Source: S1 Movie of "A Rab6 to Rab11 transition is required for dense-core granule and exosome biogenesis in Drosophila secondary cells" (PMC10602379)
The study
The authors use secondary cells of the Drosophila male accessory gland, which have unusually large secretory compartments (about 5 µm across), to study how dense-core granules (condensed stores of protein for secretion) and exosomes are made. They film living cells and knock down trafficking genes.

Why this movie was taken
It is part of the basic description of unperturbed cells, with no knockdown. A gland from an adult male kept at 29°C for 5-7 days after eclosion was dissected and imaged live ex vivo by wide-field microscopy. Two Rab GTPases, which mark membrane compartments, are tagged at their own gene loci: YFP-Rab1 (yellow) and CFP-Rab6 (cyan). Both are overlaid on DIC (grey), which shows compartments and any dense cores inside them. Single merged panel; the printed clock runs from 0 to 120 min over 31 frames, about 4 min apart. The scale bar is unlabelled in the frames; it is 10 µm in the related figure. Whether each frame is one optical slice or a projection is not stated.

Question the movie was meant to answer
How, if at all, are the compartments carrying Rab1 and those carrying Rab6 related to each other over time?

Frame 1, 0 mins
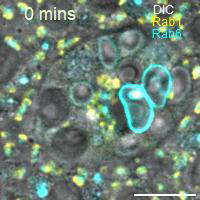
Each secondary cell secretes seminal fluid proteins through a few huge compartments, where cargo condenses into dense cores and internal vesicles can become exosomes. In other cells, Rab1 acts in ER-to-Golgi and early Golgi traffic, and Rab6 at the trans-Golgi and on carriers leaving it. The experiment asks whether compartments carrying the two Rabs are separate populations or stages of one membrane changing its identity.

One secondary cell lies among smaller-organelled cells, probably main cells, whose scattered short bars carry Rab1 and Rab6 side by side, as expected of polarised Golgi stacks. Two large, dark discs on one side of the secondary cell are probably its nuclei, since these cells are binucleate.

At 0 min its large compartments are already unequal. Rab6 strongly coats two touching ones: an elongated one, about 8 µm long if the bar is 10 µm, without an obvious dense core but with a bright internal patch, and a neighbour with Rab6 signal around a core-like body, perhaps on internal membranes. Several others have only faint Rab6 rims around visible cores. Rab1 is concentrated in small clustered structures beside them, with no clear Rab1 ring on a large compartment. The differing Rab6 levels could reflect maturation, but one frame cannot order them.

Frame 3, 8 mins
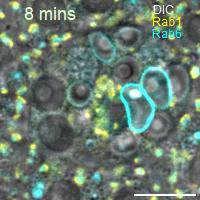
The secondary cell keeps its large compartments distinct over these 8 minutes, so Rab6 identity is stable on this timescale. The two strongly coated compartments remain separate although they press together, and the dimmer ones neither gain a strong Rab6 coat nor lose their cores. In the rounder bright compartment, Rab6 around the core-like body fades by 8 min; internal membranes may have moved, but cores and rims elsewhere sharpen, so a focus shift could also explain it.

The Rab1 membranes between the nuclei and these compartments are more dynamic. Scattered puncta form an arc by 4 min, then a more continuous, lobed cluster by 8 min, while the distinct Rab6 spots among them become less obvious. This is probably Golgi-associated membrane rearranging, perhaps with some swelling, but no large Rab1-ringed compartment is resolved and no Rab1-to-Rab6 conversion is visible.

The dark discs beside the cluster now look rounder, one with a clear nucleolus-like body, supporting their identification as nuclei.

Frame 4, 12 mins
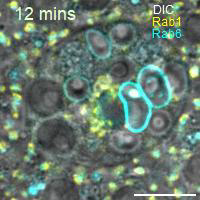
The cell's Rab6 compartments keep their identities: the two strongly coated ones still press together without fusing, and the weakly coated ones keep their cores. In the rounder bright compartment, Rab6 is again clear around the core-like body, with small Rab6 spots in the lumen. The fading at 8 min was therefore probably a shift in focus or of internal membranes, not lasting loss. These spots fit intraluminal vesicles around a core, made from Rab6-bearing limiting membrane, though their budding is not seen.

The Rab1 membranes are still reorganising. Their lower part has become a cluster of small, vesicle-like lobes, and the whole group now curves around a dark, roughly 4 µm area beside the elongated compartment, with faint Rab6 haze on the side facing the Rab1 membranes. No continuous Rab1 or Rab6 rim encloses it here. It is probably the edge of an existing compartment lying mostly at another depth: the paper's S2 Movie, apparently the same cell on the same clock at another focal level, shows a complete, strong Rab6 ring about 6 µm across at this place, with Rab1 membrane packed against it. A new compartment swelling from the Golgi is therefore the less likely reading.

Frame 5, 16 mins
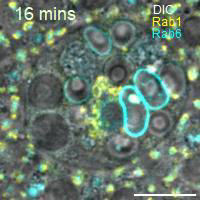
The secondary cell now shows its Rab1 membrane forming at least one real vesicle: a closed Rab1 ring around a clear lumen, roughly 1.5 µm across, at the upper end of the cluster. A fainter loop was already there at 12 min, so it may have sharpened rather than newly formed. Rab1 therefore does mark rounded compartments, though much smaller than the Rab6-coated ones. It could be a swelling early Golgi cisterna or a young secretory compartment; no Rab6 is evident on its rim yet.

Rab1 membranes also gather into a compact bridge reaching the tip of the elongated Rab6 compartment. Contact alone does not show delivery or fusion, and that compartment's coat remains Rab6 without an evident Rab1 segment.

The dark area persists with Rab6 haze along its Rab1-facing side, making a transient focus effect less likely, but it still lacks a complete rim. The two strongly coated compartments shift and change outline slightly without merging, and the established cores persist.

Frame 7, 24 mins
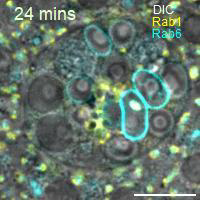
The Rab1 membranes keep remodelling, while the large Rab6 compartments hold their identity. The small Rab1 ring narrows into a strand by 20 min and is no longer resolved at 24 min, so either it was short-lived or it turned out of focus; it did not visibly grow into a secretory compartment. By 24 min the Rab1 cluster has broken into thicker patches, the lower ones wrapped around dark, round bodies about 1 µm across. These could be swelling Golgi-derived vesicles, but lipid droplets or lysosomes pressed into the Rab1 membrane would look similar.

Rab6 outlined more of the dark area's Rab1-facing side at 20 min, then became patchier as the area narrowed. This favours a Rab6-bearing organelle partly in focus, without showing that it came from Rab1 membrane.

The elongated compartment loses some of its waist and its bright patch persists inside, so its limiting membrane is deformable. It stays separate from its Rab6-coated neighbour, and no Rab1-to-Rab6 switch is visible.

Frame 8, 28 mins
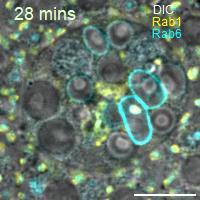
The secondary cell is rearranging its organelles, and one small body inside its Rab1 membranes starts to enlarge. Of the dark bodies those membranes wrapped at 24 min, the one nearer the lower nucleus widens from about 1.1 to 1.8 µm. Rab1 still lies on every side of it and exceeds Rab6 on the side facing away from the main cluster. A young vacuole swelling within early Golgi membrane fits this better than a lipid droplet or lysosome, though a deeper section of an existing body would also look larger. Its smaller neighbour does not grow.

The other Rab1 membranes gather into two groups: a compact patch above the tip of the elongated compartment, and a lobed strand along the dark area, which narrows and keeps only Rab6 haze.

The elongated Rab6 compartment tilts and its sides straighten, so it lies along a slightly longer stretch of its rounder neighbour. The two keep separate outlines, and the patch and core-like body have not mixed. Membranes outside the cell hold their positions, so this is movement within the cell, probably cytoskeletal forces or crowding acting on soft compartments. No large compartment acquires Rab1 or exchanges it for Rab6, and the weakly coated ones keep their cores.

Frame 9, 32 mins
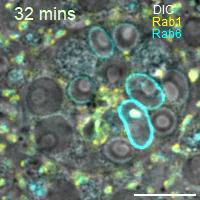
The vacuole growing inside the Rab1 membranes is now about 2.2 µm across and drawn out toward the lower nucleus. Rab1 runs along its edge on all sides, including the side facing the nucleus, where it is about twice as strong as Rab6. This is the clearest view so far of a clear-lumened body enclosed by Rab1 membrane, and it has roughly doubled in width since 24 min. Whether Rab1 sits on its own limiting membrane or on Golgi membrane folded round it is not resolved.

The rest of the Rab1 membranes open out and reconnect. The compact patch above the elongated compartment's tip loosens into a mesh around a small dark gap and runs almost continuously into the lower group. There, Rab1 also curves into an incomplete loop about 2 µm wide beside the vacuole. The loop's interior is hazy with Rab1, so a folded cisterna fits as well as a second young compartment.

The dark area beside the elongated compartment narrows to a mottled strip with a few Rab6 spots. The two strongly Rab6-coated compartments stay separate. The elongated one regains a slight waist, and Rab6 spots again lie against its neighbour's core-like body, consistent with mobile internal membranes. Neither rim gains Rab1.

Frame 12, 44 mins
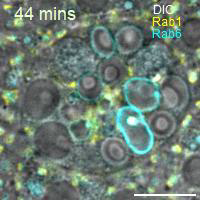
The vacuole beside the Rab1 membranes changes its coat, the clearest sign so far of one compartment switching identity. At 32 min Rab1 dominated its edge on every side. By 36 min, one frame later, Rab1 on the side facing the lower nucleus has dropped to about a third and a faint rim with more Rab6 than Rab1 encloses the vacuole. At 40-44 min Rab1 on that side is no stronger than in nearby cytoplasm, while Rab6 stays. The vacuole meanwhile grows to almost 3 µm, and from 36 min a Rab6-rich patch sits where it touches the Rab1 membranes, perhaps a domain or carriers supplying Rab6.

A Golgi-derived vacuole gaining Rab6 as it loses Rab1 would explain this. Sliding free of overlying Rab1 membrane, or a focus shift, could exaggerate the speed. Bleaching cannot, since both signals elsewhere change little between these frames. The separate Rab1 loop seen at 32 min collapses into a strand by 40 min.

In the rounder Rab6 compartment, the core-like body fades while Rab6 concentrates at one spot on the rim, perhaps a membrane domain or docked carrier. In the elongated one, a Rab6 strand links the inner patch to the limiting membrane at 44 min, suggesting that inner membranes can connect with it. The two remain separate.

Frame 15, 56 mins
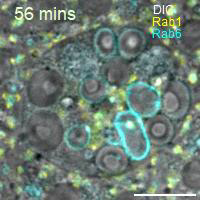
The vacuole by the lower nucleus completes its Rab6 coat and becomes a clear large Rab6 compartment. Rab1 had already fallen away from its outer side by 40 min; here Rab6 on that rim keeps rising, from weak and irregular at 48 min to a closed, round ring about 4 µm across at 56 min. The Rab6-rich patch where it meets the Rab1 membranes flattens along the rim, as if carriers or a Golgi-derived domain were feeding into it, though no fusion is resolved. It has no obvious dense core, which fits a young compartment. Together with the earlier frames this gives an order: Rab1-enclosed and growing, then weakly Rab6-rimmed, then strongly Rab6-ringed. Nucleoli and cores also change sharpness, so refocusing may exaggerate the last gain.

A small Rab6 loop also appears against the elongated compartment's side. A bud or docked vesicle is possible, but the S2 Movie, apparently the same cell at another focal level, has its large Rab6 ring overlapping this place, so the loop is probably part of that compartment entering this plane. The elongated compartment's inner patch carries Rab1-channel signal too, so it may be mixed membrane or autofluorescent material rather than Rab6 alone. The two original Rab6 compartments remain separate.

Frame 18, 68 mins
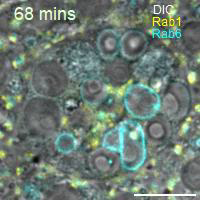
The cell brings another Rab6 compartment into view rather than clearly making one. The small loop against the elongated compartment is a closed, wedge-shaped outline by 60 min, dims at 64 min and is a D-shaped profile about 3 µm across by 68 min. The S2 Movie, apparently the same cell at another focal level, shows a strongly Rab6-ringed compartment overlapping this place. It has been present since the start and has shrunk to just over 4 µm by now. The wedge is therefore probably a section through its edge, and the apparent swelling comes from movement through focus. A Rab6 wall still divides it from the elongated compartment, so the two are touching, not fused, and no Rab1 stage is seen on its rim.

The vacuole by the lower nucleus keeps its Rab6 ring while moving away from the Rab1 cluster, as a compartment leaving the Golgi region might. Its profile shrinks to just over 3 µm, and a core-like centre at 64 min does not stay clear.

The elongated compartment turns upright and loses its broad contact with the rounder one. A pale, rounded body emerges in its lower half, possibly a condensing core, though blurring nucleoli make refocusing an alternative. A Rab6 spot beside the core of the dim compartment below fits intraluminal membrane.

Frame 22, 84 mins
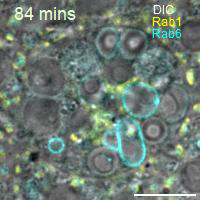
The vacuole that gained Rab6 keeps its new identity but does not keep enlarging. It moves farther from the Rab1 cluster and shrinks steadily from just over 3 µm to about 2.5 µm, while its Rab6 rim becomes brighter and crisper even as the film as a whole bleaches. Loss of fluid or membrane could concentrate Rab6 on a smaller surface; a shifted section could also shrink the profile, though the sharp rim makes blurring alone unlikely. A Rab1 punctum passes nearby without visibly fusing.

The wedge-shaped Rab6 profile keeps a strong outline until 76 min, then dims and narrows by 84 min. It is probably the edge of a compartment lying mostly at another depth, so its changing outline may reflect movement through focus. Its dividing wall persists, so neither fusion nor separation is seen.

The elongated compartment becomes teardrop-shaped and its pale lower body loses definition, weakening my suggestion at 68 min of a condensing core. The Rab6 spot on the rounder compartment's rim has lasted, favouring a stable domain over a passing carrier. The Rab1 membranes draw into a denser mesh, but no new Rab1-to-Rab6 transition is visible.

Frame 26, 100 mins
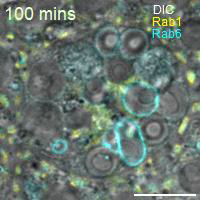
The secondary cell now seems to be reorganising the insides of its Rab6 compartments. The vacuole near the lower nucleus narrows a little more until about 92 min and then holds its size, while its rim dims from 92 min and a Rab6 spot appears against its inner side by 96-100 min. Rim membrane may be moving inward as intraluminal vesicles, though no budding is resolved. It also drifts back slightly toward the Rab1 cluster, so its earlier retreat was not steady export.

In the rounder Rab6 compartment, a smooth-edged body emerges from mottled contents and is distinct by 100 min. Cargo may be condensing into a core, but the nuclei and the dim neighbour blur over this interval, so a shifted section is equally possible.

Within the Rab1 mesh, a ring about 2 µm across is visible from 88 min and persists, though less crisp by 100 min. It outlasts the 16 min ring, making it another precursor candidate, but shows no clear Rab6 rim and does not enlarge as the vacuole did. The wedge-shaped profile narrows, concentrates Rab6 at its lower corner and remains walled off from the elongated compartment.

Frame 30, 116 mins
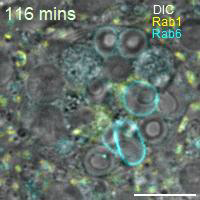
The vacuole near the lower nucleus loses its closed Rab6 ring. The rim is intact at 104 min, ragged around an inner Rab6 spot at 108 min, and only a hazy patch by 116 min. Collapse or fragmentation into small Rab6 membranes is possible, but the vacuole probably moved out of focus, since the cored compartment nearby stays sharp. My suggestion at 100 min of inward budding is therefore weaker: the inner spot may have been its curved surface sliding through the plane.

In the rounder Rab6 compartment, the smooth body persists at the same place through these 16 minutes while the nuclei go on blurring. That makes a passing section less likely and a real body, perhaps a forming core, more likely, though it does not grow or round up.

The wedge-shaped profile's Rab6-rich corner draws out into a short spike at 104 min and is gone by 108 min, leaving a thinner outline. A tubule may have retracted or detached; no release is seen. Its dividing wall holds.

The Rab1 ring remains faintly visible in its mesh, but has neither grown nor clearly gained Rab6, so no second Rab1-to-Rab6 transition is seen.

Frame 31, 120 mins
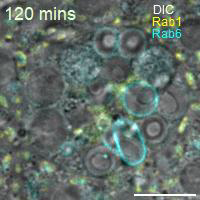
The vacuole near the lower nucleus has not disintegrated: its hazy patch resolves into a small Rab6 halo, about 2 µm across, around a bright centre. In the S2 Movie, apparently the same cell at another focal level, haze at this place sharpens into a small Rab6 ring by this time. The collapse or fragmentation I considered at 116 min is therefore unlikely; the vacuole has moved to another depth. The bright centre could be a small core, internal membrane or the vacuole's cap.

The Rab1 ring remains a profile up to about 2 µm across, having lasted since 88 min. A spot on its lower rim, already there at 104 min, and a faint tint suggest some Rab6 beside Rab1, but the balance of the two signals on the ring does not rise steadily, so early Rab6 recruitment is only a guess.

In the rounder Rab6 compartment the smooth body is still present with no clear change. The wedge-shaped profile stays faint.

Over two hours, the large Rab6 compartments never gained Rab1. One vacuole went from Rab1-enclosed at 24-32 min to a weak Rab6 rim at 36-44 min and a strong Rab6 ring by 56 min, growing meanwhile. This supports maturation from Rab1 to Rab6, with overlap and focus as the main reservations.

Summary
Secondary cells package secretory cargo in very large compartments, where it can condense into dense cores. In other cells, Rab1 marks early Golgi membranes and Rab6 the trans-Golgi and its carriers. Here Rab1 stays mainly on a constantly remodelling cluster between the nuclei and the large compartments. A small Rab1 ring is visible at 16 min but unresolved by 24 min. In the same cluster a dark body about 1.1 µm wide is wrapped by Rab1 at 24 min and widens to about 2.2 µm by 32 min with Rab1 still on all sides. From 36 min its outer rim carries more Rab6 than Rab1, and by 56 min it is a closed Rab6 ring about 4 µm across. It then moves away, shrinks steadily and drifts to another depth, leaving a small halo at 120 min. A wedge-shaped Rab6 profile appears beside the elongated compartment from 56 min; it is probably the edge of a large Rab6 compartment seen throughout the S2 Movie, apparently the same cell at another focal level. The two original strongly Rab6-coated compartments deform but never visibly fuse with each other or gain a Rab1 rim, and most weakly coated neighbours keep their cores. A second Rab1 ring lasts from 88 to 120 min without growing or clearly gaining Rab6.

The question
Largely answered. The movie favours a sequence in which a compartment forms within Rab1-bearing membrane, then gains Rab6 and loses Rab1 while it grows. The best evidence is one vacuole: Rab1-enclosed at 24–32 min, weak Rab6-dominated rim at 36–44 min, closed Rab6 ring at 56 min. On its side away from the Rab1 cluster, Rab1 falls to about a third between 32 and 36 min and is at background by 40 min, while Rab6 rises until 56 min; bleaching is too slow to explain this. No large compartment goes from Rab6 to Rab1, so any conversion appears one-way. Reservations remain: Rab1 membrane may have wrapped the vacuole rather than formed its rim, focus may exaggerate the speed, and this is one vacuole. The S2 Movie offers support at the other level: two small compartments with Rab1-rich rims at 44–56 min merge at about 60 min into one with a mixed Rab1 and Rab6 rim. Delivery of Rab6 by carriers, rather than recruitment in place, is not excluded.

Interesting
1. Strong Rab6 coats go with absent or indistinct cores, while weakly coated compartments usually have clear cores (0, 44, 84 min). This fits other work in these cells, where Rab6 marks immature compartments without cores and only about half of mature, Rab11-positive ones [PMC12361456]. Rab6 may leave before or as cores condense; the order is not shown here. Test: follow single compartments in 3D with Rab6, Rab11 and a core-cargo marker.

2. Two large granular bodies with speckled Rab6-channel signal persist at the cell's edge away from the nuclei (0–120 min). Secondary cells have three to five large late endosomes and lysosomes [PMC9986085], which is one likely identity; compartments packed with vesicles or autofluorescent stores are others. Test: untagged glands, LysoTracker and electron microscopy.

3. A Rab6 spot on the rounder compartment's rim faces its cored neighbour from about 40 min to the end. It fades with bleaching but stays about 1.6 times as bright as the rest of the rim at 120 min. It may be a contact site or a membrane-exit domain. Confidence is low to moderate, since overlapping membranes could brighten it. Test: volumetric imaging, photobleaching of the spot and correlative electron microscopy.

